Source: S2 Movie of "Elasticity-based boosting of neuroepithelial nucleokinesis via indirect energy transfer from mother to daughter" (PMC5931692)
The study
The authors use live imaging, mechanical experiments and simulations to ask how neural progenitor cells in the embryonic mouse cerebral cortex coordinate the movements of their nuclei. These elongated cells span the brain wall, move their nuclei along its depth in step with the cell cycle, and divide at the apical surface.

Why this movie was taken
It is an example of a newborn daughter pair with direct contact with the cell body of another G2- or M-phase cell; a companion movie shows a pair without such contact. The tissue is a cultured, unperturbed E13 cerebral wall from H2B-mCherry and Lyn-Venus double-transgenic mice, seen en face in one horizontal optical plane 5 µm from the apical surface. Magenta should be H2B-mCherry (chromatin) and grey Lyn-Venus (cell membranes); this colour key is inferred from the markers. Cyan arrowheads mark the daughter cells. Single panel, 5 frames, printed clock from -10 to 30 min; time zero is not defined and there is no scale bar.

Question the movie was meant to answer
What happens in this plane to daughter cells in contact with another G2/M cell, and over what time?

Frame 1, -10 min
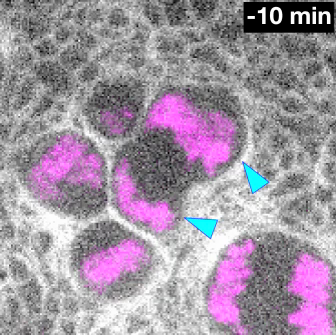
The cells are neural progenitors of the embryonic cortex, each spanning the brain wall and attached at its apical surface. The nucleus normally moves apically in G2, divides there and then moves basally as the cells enter G1, which clears space for later arrivals. Cut crosswise just beneath that surface, most progenitors appear only as the fine membrane-bounded profiles of slender apical processes, because their nuclei lie deeper; the large, rounded bodies are mainly those in or around mitosis. The movie asks how long newborn daughters remain at this level when another G2- or M-phase body presses against them, since a neighbour could push them away or hold them in place.

The marked pair is still completing division, probably in late anaphase or telophase. H2B-mCherry shows two separated, compact chromatin masses, while Lyn-Venus shows the outline pinched in on one side, consistent with an ingressing cleavage furrow, but no complete membrane between the daughters in this plane. Several rounded bodies abut them. The two cells on one flank carry condensed-looking chromatin, and could be mitotic cells or a recently divided sister pair; a third neighbour shows only faint chromatin here. Nearby, a larger cell is in anaphase, its two chromosome sets facing each other. One time point cannot reveal any movement or force.

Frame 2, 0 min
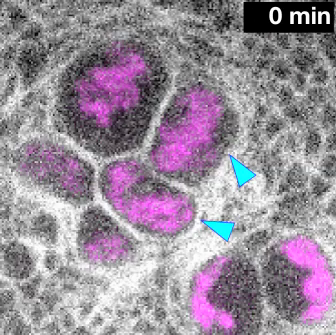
The marked progenitor has finished dividing, and its daughters are entering G1 while an adjacent cell takes over the surface for its own mitosis. Lyn-Venus now shows continuous membrane between the daughters, and their H2B-mCherry has spread from compact bands into broader, less intense masses, as expected when chromatin decondenses and nuclei re-form.

The neighbour that showed only faint chromatin has greatly enlarged in this plane and carries irregular, condensed chromatin, probably in prometaphase. Its body has probably both arrived apically and rounded up, and it now borders both daughters. Its swelling could press on them, though shape alone does not measure force.

The two flanking cells have shrunk in cross-section with dimmer chromatin, so their bodies are probably withdrawing basally; this favours the earlier reading of a recently divided pair over mitotic cells. The marked daughters, by contrast, still have nuclei at this level. The nearby anaphase cell has cleaved in two, its chromatin still compact.

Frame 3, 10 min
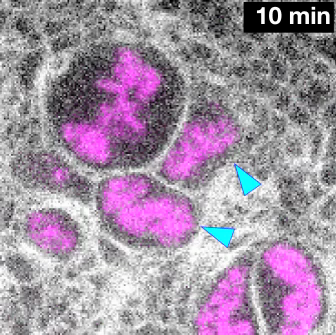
The neighbouring cell is still swelling and rounding for mitosis as the marked daughters, both touching it, begin to differ at this level. Its profile has grown by about 40% since the last frame and is now nearly circular, and H2B-mCherry shows denser, irregular clumps not aligned on a plate, supporting prometaphase. Rounding is generally driven by cortical actomyosin tension and osmotic pressure, so this cell could be pushing outward.

The daughter along its flank has lost about 30% of its profile and lies flattened against it. The other daughter, meeting the same cell, has instead grown by about 20%, its nucleus filling out as chromatin decondenses. The first daughter may be starting to leave basally or being squeezed, but both nuclei remain in the plane; one shared contact has not produced one shared response.

One flanking cell has lost most of its chromatin signal here, and the other appears reduced to a small process, consistent with basal withdrawal. A nucleus now lies beside them where only a process was seen; it is probably a new arrival, though the second flanking cell could have been displaced. The nearby sisters are separated by a more prominent membrane, and their chromatin is broadening.

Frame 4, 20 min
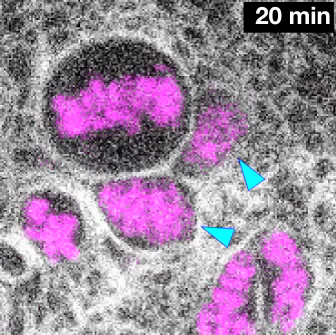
The mitotic neighbour has reached metaphase, while the two daughters beside it part ways in depth. Its scattered chromosomes have gathered into a band across the still-round cell, a plate seen edge-on, so the spindle lies roughly parallel to the apical surface, the usual orientation for these progenitors. Its profile has enlarged by about a further 16%, so the cell was still swelling, or still settling into this plane, while it built its spindle.

The daughter on its flank now shows a smaller, dimmer H2B-mCherry profile, as expected if its nucleus is moving basally out of this plane. Its sister stays, its profile no smaller than before, with a broad, filled-out nucleus and a border flattened against the mitotic cell. Contact with the same enlarging body therefore coincides with different behaviours; a push could speed one daughter's exit, but intrinsic timing could also differ.

The nucleus beside the withdrawn flanking pair is larger, brighter and lumpy, favouring a new arrival, perhaps condensing for mitosis. The other recently divided sisters both remain at this level.

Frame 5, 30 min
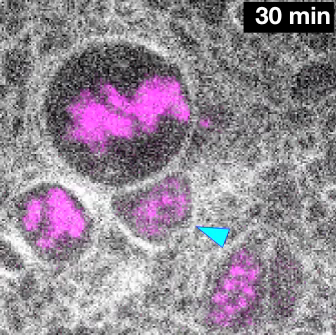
The marked daughters are clearing the apical zone one after the other while the mitotic neighbour keeps its place. The flank daughter's nucleus has almost left this plane, leaving only a speck of H2B-mCherry and no arrowhead, about 30 min after the daughters were first seen separated. Its sister is now following: its profile has shrunk by more than a third and its chromatin, now faint and patchy, has lost about three quarters of its signal here, as expected when a section grazes a nucleus moving basally. Bleaching is unlikely, because mitotic chromatin stays bright.

The mitotic cell remains round, with its chromosomes in an uneven band and no anaphase separation. Its border has advanced toward the remaining daughter, but its area has grown by only about 3%, so it is shifting into the space being vacated more than expanding. It could be pushing or simply filling that space.

The other sister pair is also dimming unequally without visibly touching this cell, so staggered exit need not require contact with it, although that pair lies at the edge of the field and its other neighbours are unseen. Beside the remaining daughter, the newly arrived cell has a larger outline and clumped chromatin, probably early mitosis. The movie thus shows turnover at the surface, but cannot isolate a push from intrinsic movement.

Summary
Cortical progenitors share limited space at the apical surface by taking turns: nuclei arrive apically, cells round up and divide, and daughter nuclei then move basally. At -10 min the marked progenitor was in late division, with separated chromatin masses and an ingressing furrow. By 0 min Lyn-Venus membrane separated the daughters and their chromatin was broadening. An adjacent cell enlarged strongly in this plane, was probably in prometaphase at 0 to 10 min, and formed a metaphase plate by 20 min; its profile grew about 1.6-fold between 0 and 20 min, then only about 3% more by 30 min. The daughter along its flank lost about 30% of its profile by 10 min, dimmed by 20 min and had almost left by 30 min. Its sister's profile instead grew about 20% by 10 min and held until 20 min, then shrank by more than a third and lost about three quarters of its chromatin signal by 30 min.

Meanwhile a probable older daughter pair withdrew, another cell arrived nearby and appeared to condense its chromatin, and a second progenitor divided. Its daughters were also fading, unequally, by 30 min. The surface zone therefore turned over within tens of minutes.

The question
Partly answered. Two daughters touching an M-phase body both began to leave this plane, but not together. Taking 0 min as the first frame with separated daughters, one had almost gone by 30 min; the other was leaving at 30 min, with its exit incomplete. The 0 and 10 min frames show the contact and the flank daughter's narrowing, and the 20 and 30 min frames show the loss of chromatin signal. Disappearance fits basal movement, but one plane cannot show the path or depth reached.

The timing and flattened borders are compatible with a push from the rounded cell, but do not establish it. In the companion movie, a pair without such contact lost its chromatin from the same depth by 20 min in both daughters, so contact is not required for departure, and this pair was not faster for having it. That is one pair against one, with no force measurement. In another of the study's movies, a labelled pair shrank continuously at this depth from the start, so a shrinking profile is not in itself a sign of being squeezed.

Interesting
First, sisters left unequally in the marked pair and apparently in the second pair, which did not visibly touch the large mitotic cell but lies at the field edge. In mouse cortex sisters usually move basally in sequence, the one inheriting the basal process moving more directly (PMC4309187). That could explain the stagger, but the process is not visible here, and the contact-free companion pair left within the same 10 min interval. Sparse labelling and volumetric tracking of many pairs could test it.

Second, the mitotic cell's growth matched only one sister's exit. The flank daughter narrowed while it swelled; the other kept a full profile through the same swelling and left once growth had nearly stopped. The measurements are clear for this pair; the inference that expansion is not the only trigger is a guess, since the cell also shifted toward the second daughter. Ablating or softening the mitotic neighbour would test it. Its lack of anaphase by 30 min is not evidence of a delay: in the study's control movie a neighbouring cell held a plate-like band for about 20 min before separating.

Third, a new cell appeared beside the withdrawing flanking pair, so vacated sites may favour new arrivals. Confidence is low from one example, because chance or related cell-cycle timing could cluster divisions. Spatial statistics, clonal labelling and laser ablation of a departing cell could distinguish these.

